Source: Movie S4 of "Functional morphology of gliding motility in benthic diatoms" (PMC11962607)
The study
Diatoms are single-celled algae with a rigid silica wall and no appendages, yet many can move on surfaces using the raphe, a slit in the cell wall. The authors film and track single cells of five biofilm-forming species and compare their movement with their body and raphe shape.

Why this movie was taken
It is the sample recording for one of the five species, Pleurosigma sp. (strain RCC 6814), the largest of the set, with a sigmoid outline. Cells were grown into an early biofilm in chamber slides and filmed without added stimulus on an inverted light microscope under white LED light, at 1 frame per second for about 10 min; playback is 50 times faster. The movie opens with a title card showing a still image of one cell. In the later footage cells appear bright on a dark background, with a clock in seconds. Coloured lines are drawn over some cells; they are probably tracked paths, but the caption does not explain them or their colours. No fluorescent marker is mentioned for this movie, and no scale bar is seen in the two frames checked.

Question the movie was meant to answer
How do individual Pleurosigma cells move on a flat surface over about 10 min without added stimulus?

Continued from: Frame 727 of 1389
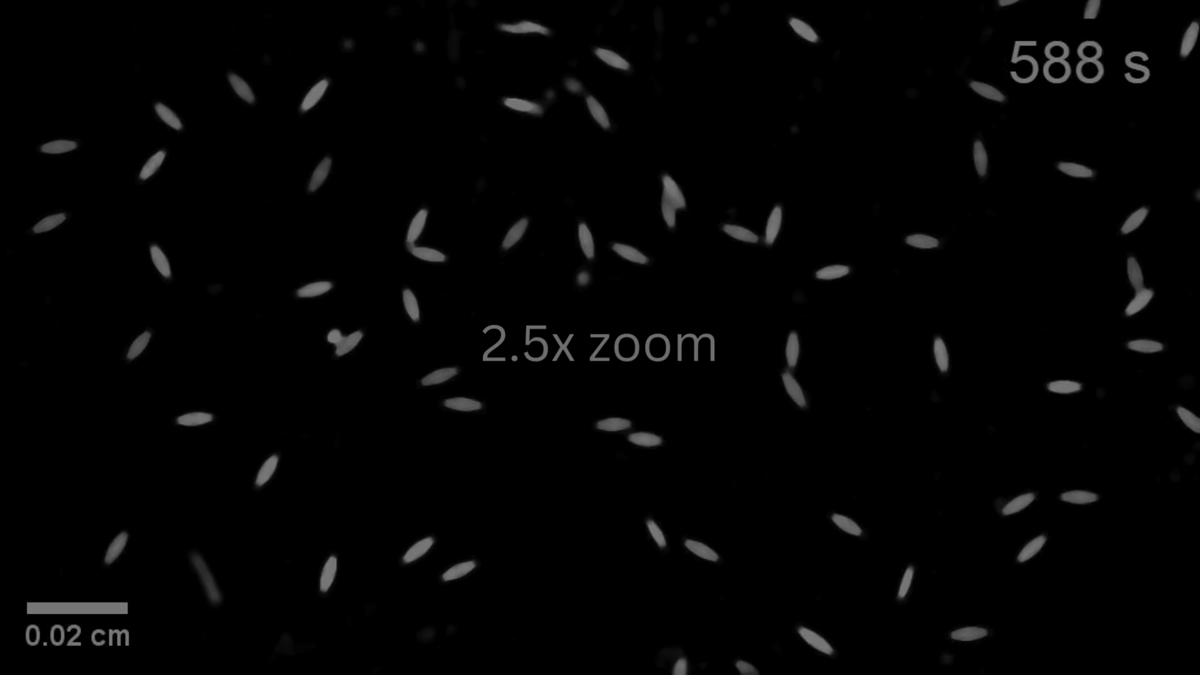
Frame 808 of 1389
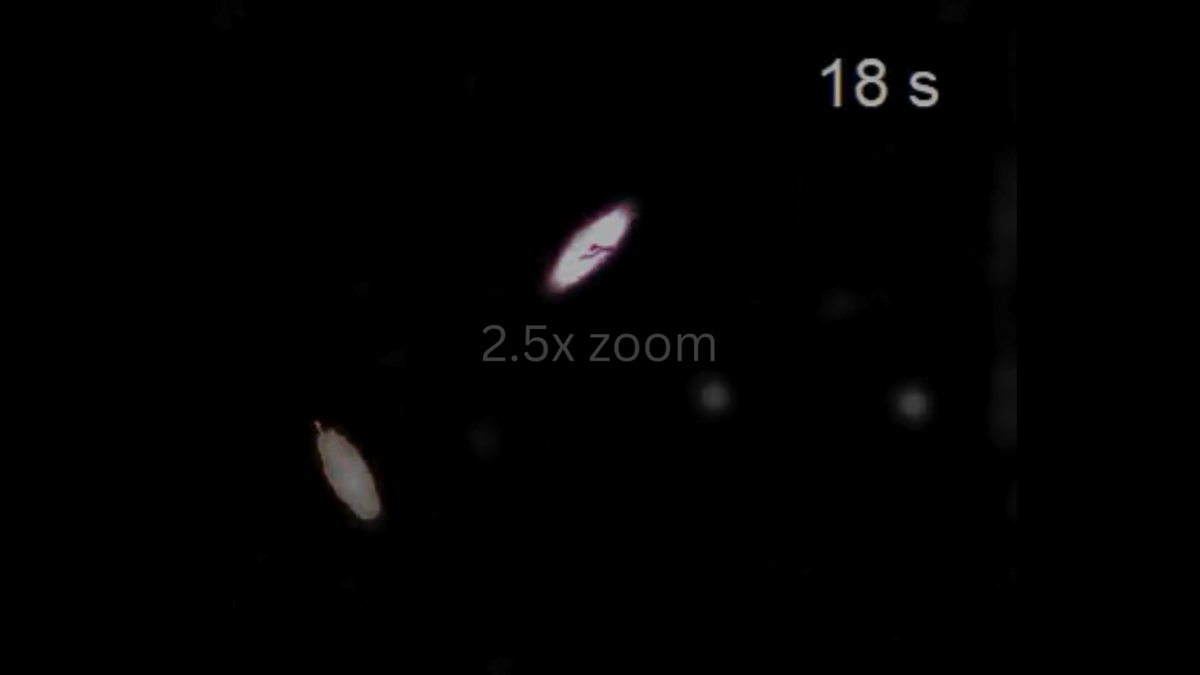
Two separate cells now show the two parts of Pleurosigma movement, steady gliding and pausing or reversing with a turn. The clock has restarted because this enlarged excerpt replays the same recording: the lower cell is the one near the upper-left edge of the population view, while the upper cell begins just beyond that view's top edge. Their behaviour is therefore not a later stage than the 588 s scene.

Between 6 and 18 s the lower cell glides about half a body length, near 3–4 µm/s, almost along its own axis while turning slightly. This fits sustained traction along the raphe by one direction of the motor. The line drawn behind its trailing pole starts about where its middle lay at 6 s, supporting the idea that the lines are tracked centre paths.

The upper cell shifts its centre by only about one-fifth of a body length while its axis turns roughly 10°, and its short path folds sharply inside its outline. It has probably reversed with uneven grip, so a cell can look nearly parked while its motor works. Neither cell touches a neighbour, so contact is not needed for the turn.

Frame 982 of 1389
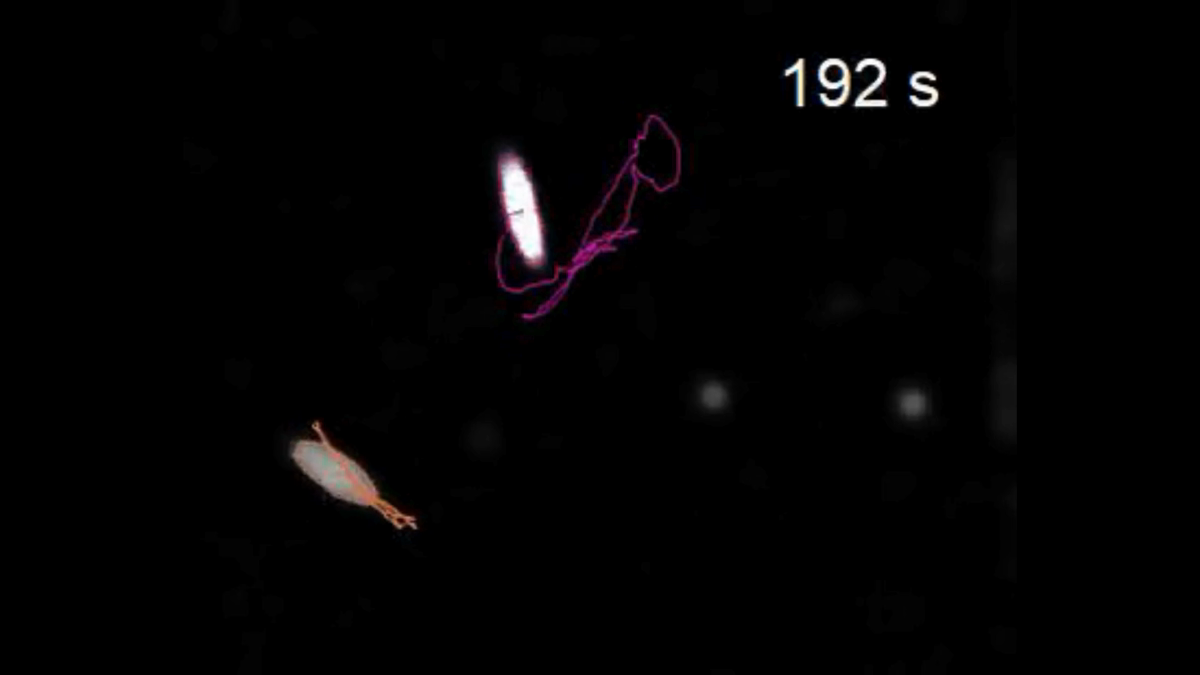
The two cells run the same reversing motor but steer differently. The lower cell never parks for long: it backs up by 66 s, shuttles out by about 95 s, back by 126 s, out again by 156 s and back at 192 s. Its strokes span 75–90 µm, a little over a body length, along nearly one track, so it ends close to its 18 s position. Its axis has still turned about 20°, so strokes do not cancel perfectly.

The upper cell slides out and reverses, covering at least 150 µm between 75 and 105 s (5 µm/s or more). Its tight loop is really a pivot: from 126 to 132 s one pole stays almost in place while the other sweeps round it, more than half a body length every 3 s. A curved glide adds to the clockwise turn, so by 162 s the cell lies nearly along its old axis with its poles exchanged. A second clockwise pivot at 177–183 s leaves it almost upright.

One end is probably held while the other loses grip. In another raphid diatom, tight turns come when only one raphe branch touches the surface and gentle ones when both do (PMC13056149). No neighbour visibly touches either cell, so contact seems unnecessary for reversal or pivoting.

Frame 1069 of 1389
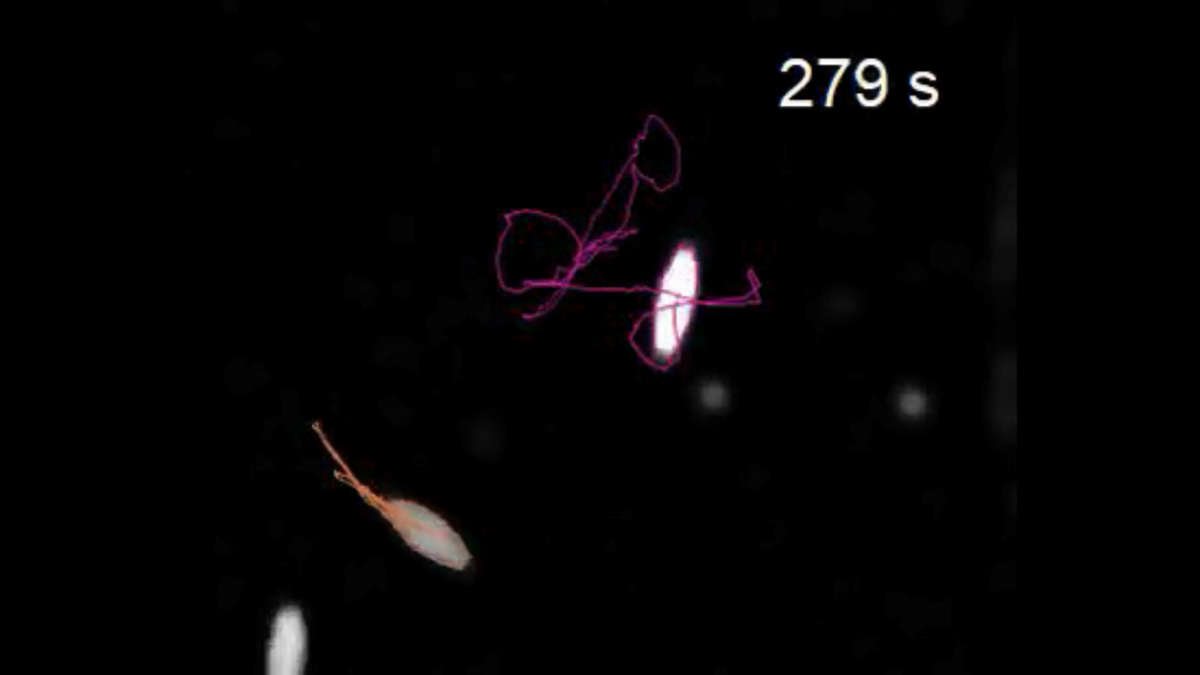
The upper cell alternates pivots with a long run, while the lower keeps shuttling. The upper cell swings clockwise again about one nearly fixed pole at 192–195 s and lies crosswise by 207 s, then reverses and glides about 165 µm along a nearly straight path by 243 s (about 4–5 µm/s on average, in bursts). There it makes a short hook, backs away at roughly 8 µm/s, and pivots anticlockwise by 60–70°, which leaves it nearly upright at 279 s. An S-shaped raphe would be expected to bias both leading poles the same way, so a turn of the opposite sense suggests that which end grips, or unequal pull by the two raphe branches, also helps steer.

The lower cell pauses until about 207 s, goes out by 234 s, returns by 264 s and leaves again, spanning 70–95 µm. A third cell pokes in from the lower edge, withdraws, then re-enters; the population view follows this individual while it is out of sight, and it shuttles about 85 µm roughly every 60–70 s. The three cells reverse out of step and without visible contact, suggesting that each switches its own motor rather than following a shared cue.

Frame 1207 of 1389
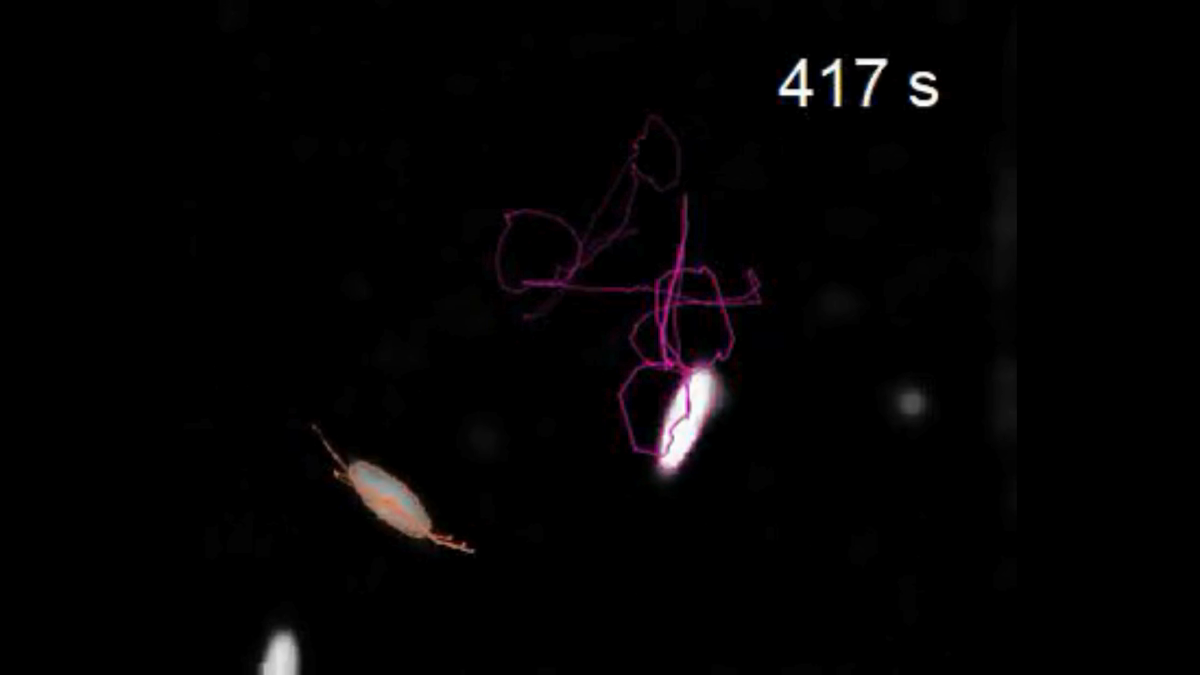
The upper cell first shuttles, then pivots, staying within a small patch despite an active motor. It glides about 70 µm along its axis by 291 s and waits, backs down almost the same line by 321 s (7–8 µm/s), drives most of the way up by 342 s and is down again by 354 s. Then it swings anticlockwise, mainly about one end, through more than 200° by 378 s. At 399–405 s it swings clockwise by about 165°: one pole stays within roughly 10 µm while the other sweeps more than a body length in 3 s, and the outline narrows as if the cell had rolled toward its edge. The change of sense again argues against raphe curvature alone; the end that keeps its mucilage grip, or unequal pull by the two raphe branches, probably steers too. It brushes an unidentified round spot, so contact cannot be wholly excluded here.

The lower cell keeps shuttling over about a body length. At its far end, at 393 s, its axis has swung roughly 15°, and it swings back by 417 s, so this turn largely cancels, unlike the earlier drift. The lower-edge cell, the same individual as before, comes back near 351 and 417 s after withdrawing in between, so its reversals recur about every 70 s.

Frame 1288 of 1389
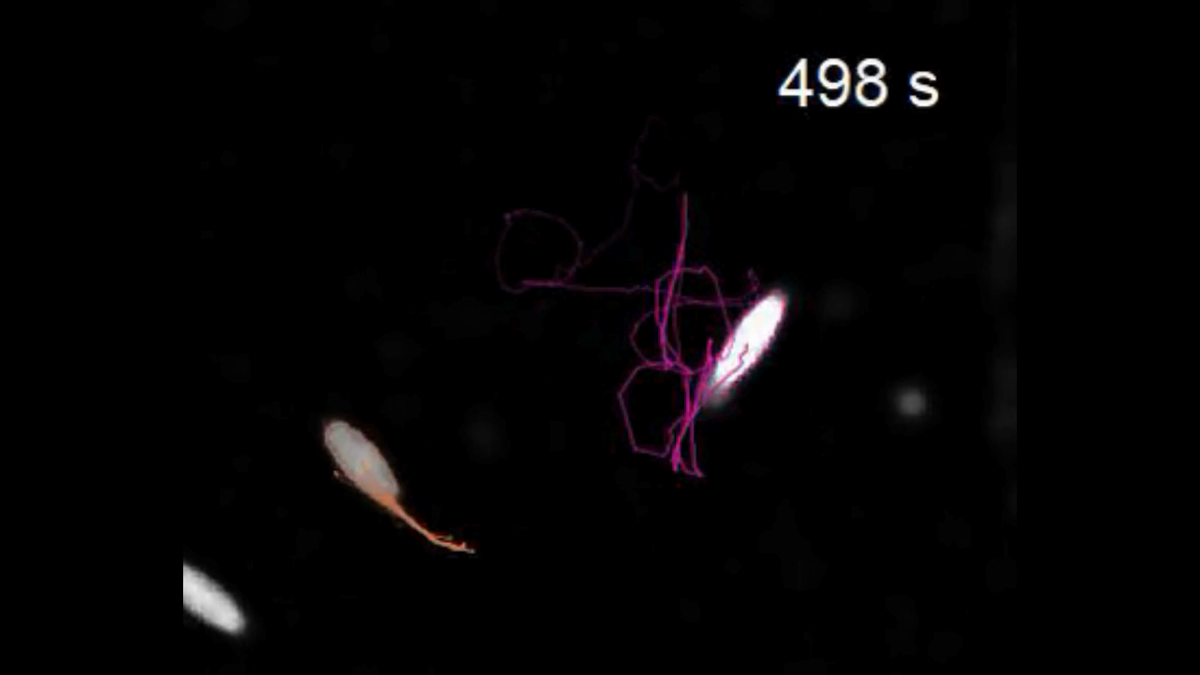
The upper cell gives up pivoting for plain shuttling, so straight strokes and pivots are probably two outputs of one motor. It first slips back about 35 µm by 423 s, advances some 90 µm by 444 s, backs down about as far by 465 s, drives up again by 489 s (5–6 µm/s on average) and then nearly stops. Its axis ends tilted roughly 15° further clockwise than at the start, so these strokes do not fully cancel. The round spot stays put as the cell passes over or beside it, so any contact neither carries it along nor blocks gliding.

The lower cell runs out about 60 µm by 456 s, then returns past its starting point by 498 s. Its axis swings about 25° between the ends, following its bent track, as expected if traction guides it back along one curve; raphe shape or leftover mucilage could do this.

The third cell changes its habit. After several minutes of regular shuttling across the lower edge it enters fully, creeps at only about 1 µm/s in an arc that turns it about 50° anticlockwise, and starts leaving at the left edge, so a shuttling cell can switch to sustained slow gliding with almost no reversal.

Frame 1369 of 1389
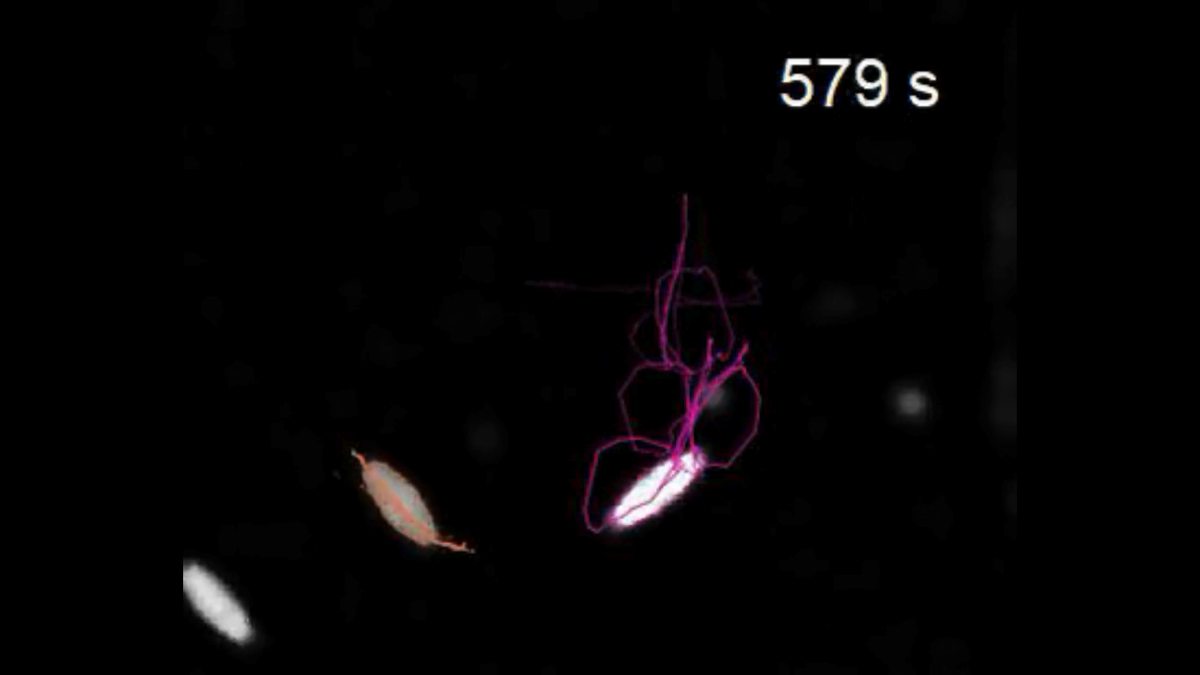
The three cells end the recording still switching their motors, with no sign of settling or dispersing. The upper cell backs about 80 µm down its track by 507 s (8–9 µm/s), then at 519–525 s swings anticlockwise about 130° around one nearly fixed pole. It leaves along a different axis, reaches its far end at 570 s and swings back clockwise by about 175° by 579 s, again with one end almost still and its outline narrowed at the fastest moment. Pivoting returns within a minute of plain shuttling, and in both senses, supporting the view that one motor alternates between the two as the cell's grip changes, perhaps when one raphe branch loses contact.

The lower cell repeats its old route: after a pause it goes out about 75 µm by 534 s, is back by 567 s, and is more than half a body length out again by 579 s, at about 2–6 µm/s.

The third cell resumes reversing at the left edge: it comes in by 525 s, withdraws by 555 s, re-enters by 567 s and backs off again, over about 35–40 µm each time, shorter than its earlier strokes.

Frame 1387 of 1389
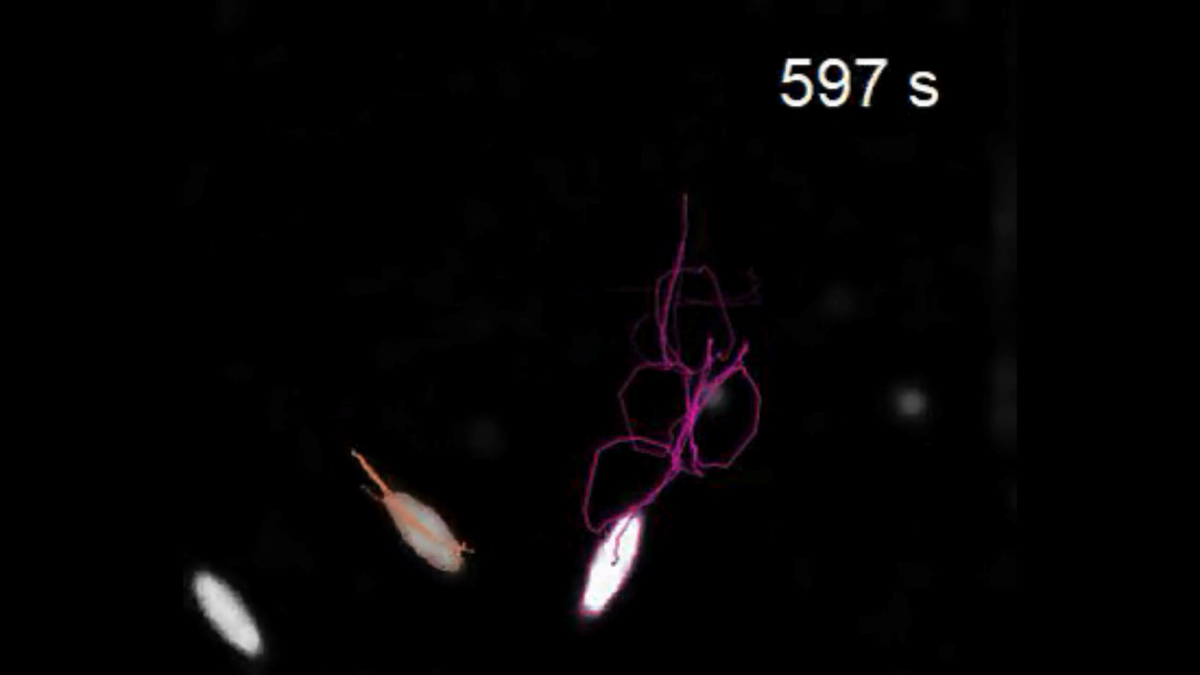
The upper cell makes one more stroke and then almost parks, so the recording closes on a stop-and-go motor, not a steady glide. It slides about 55–60 µm down-left by 591 s (roughly 5 µm/s), curving as its axis swings about 25° anticlockwise, then barely moves through 597 s. Its path ends in a tiny hook, perhaps the start of a reversal or a small pivot on its mucilage grip; the movie stops too soon to tell.

The lower cell keeps going out along its old track, more slowly, covering about 25–30 µm with little turning. The third cell lingers at the left edge, then moves fully into view between 594 and 597 s, at roughly 4 µm/s, another reversal out of step with its neighbours.

Over 10 min, unstimulated Pleurosigma here moves actively but locally: reversals, pauses and loops fold long travel into small patches, probably by switching raphe traction and changing grip. The motor and mucilage themselves remain unseen.

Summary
Pleurosigma is locked in a rigid silica wall, so it must glide. In other raphid diatoms, mucilage strands secreted through the raphe are probably pulled by actin and myosin beneath it; none of this machinery is visible here. In the population view (9–588 s), active cells glide along their long axes at about 4–9 µm/s in unrelated directions, while about two-fifths hardly move. Reversals, clear by 39–96 s, keep most cells near where they began; one cell returns to the same place about every 40–45 s. Cells also meet, overlap, fold and part: the central pair does so repeatedly, while the lower-centre pair stays joined from 39 s to about 264 s, meets again near 402 s and then separates.

The close view (6–597 s) replays the same recording around two cells at the population view's upper-left edge. One shuttles along nearly one track and lies at almost the same place at 279 and 597 s. Its neighbour alternates straight strokes, pauses and rapid pivots about one nearly fixed pole, and shifts about 2.5 body lengths between those times. The cells reverse out of step, so each probably switches its own motor, while changing grip helps steer it.

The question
Over about 10 min, unstimulated Pleurosigma cells move by stop-and-go gliding: strokes of about one to two body lengths, frequent reversals without turning around, pauses, and pivots about one end. Most travel cancels, and activity differs greatly among cells.

The movie answers this clearly for the kinds of movement, but only partly overall. Frames 157–235 show gliding and reversal, 235–727 local shuttling across the population, and 982–1387 shuttling and pivoting along tracked paths. Only two cells have drawn tracks, both already part of the same recording, and the movie does not show how raphe shape or mucilage produces the motion.

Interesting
1. The upper tracked cell's tight loops are largely pivots: one pole moves only a few micrometres while the other sweeps up to more than a body length in 3 s, in either sense. That one end stays put is sure; why is not. Tight turns in another raphid diatom come from contact by a single raphe branch (PMC13056149); a mucilage tether at one pole is an alternative. Test: image adhesion by interference reflection during pivots, with the leading pole identified.

2. The lower cell reuses almost one track for 10 min. It could be following its own mucilage, or simply reversing along a fixed curve. Retracing is clear; trail-following is a guess. Test: label mucilage with a fluorescent lectin, or remove trails enzymatically, and compare retracing.

3. Some pairs repeatedly slide, fold and rejoin. This could reflect reversible mucilage adhesion helping early biofilm form, or sexual pairing, or chance meetings between shuttling cells. Repeated contact is sure; its function is not. Test: compare contact durations with simulated random encounters, vary cell density, and follow pairs for days for gametes.

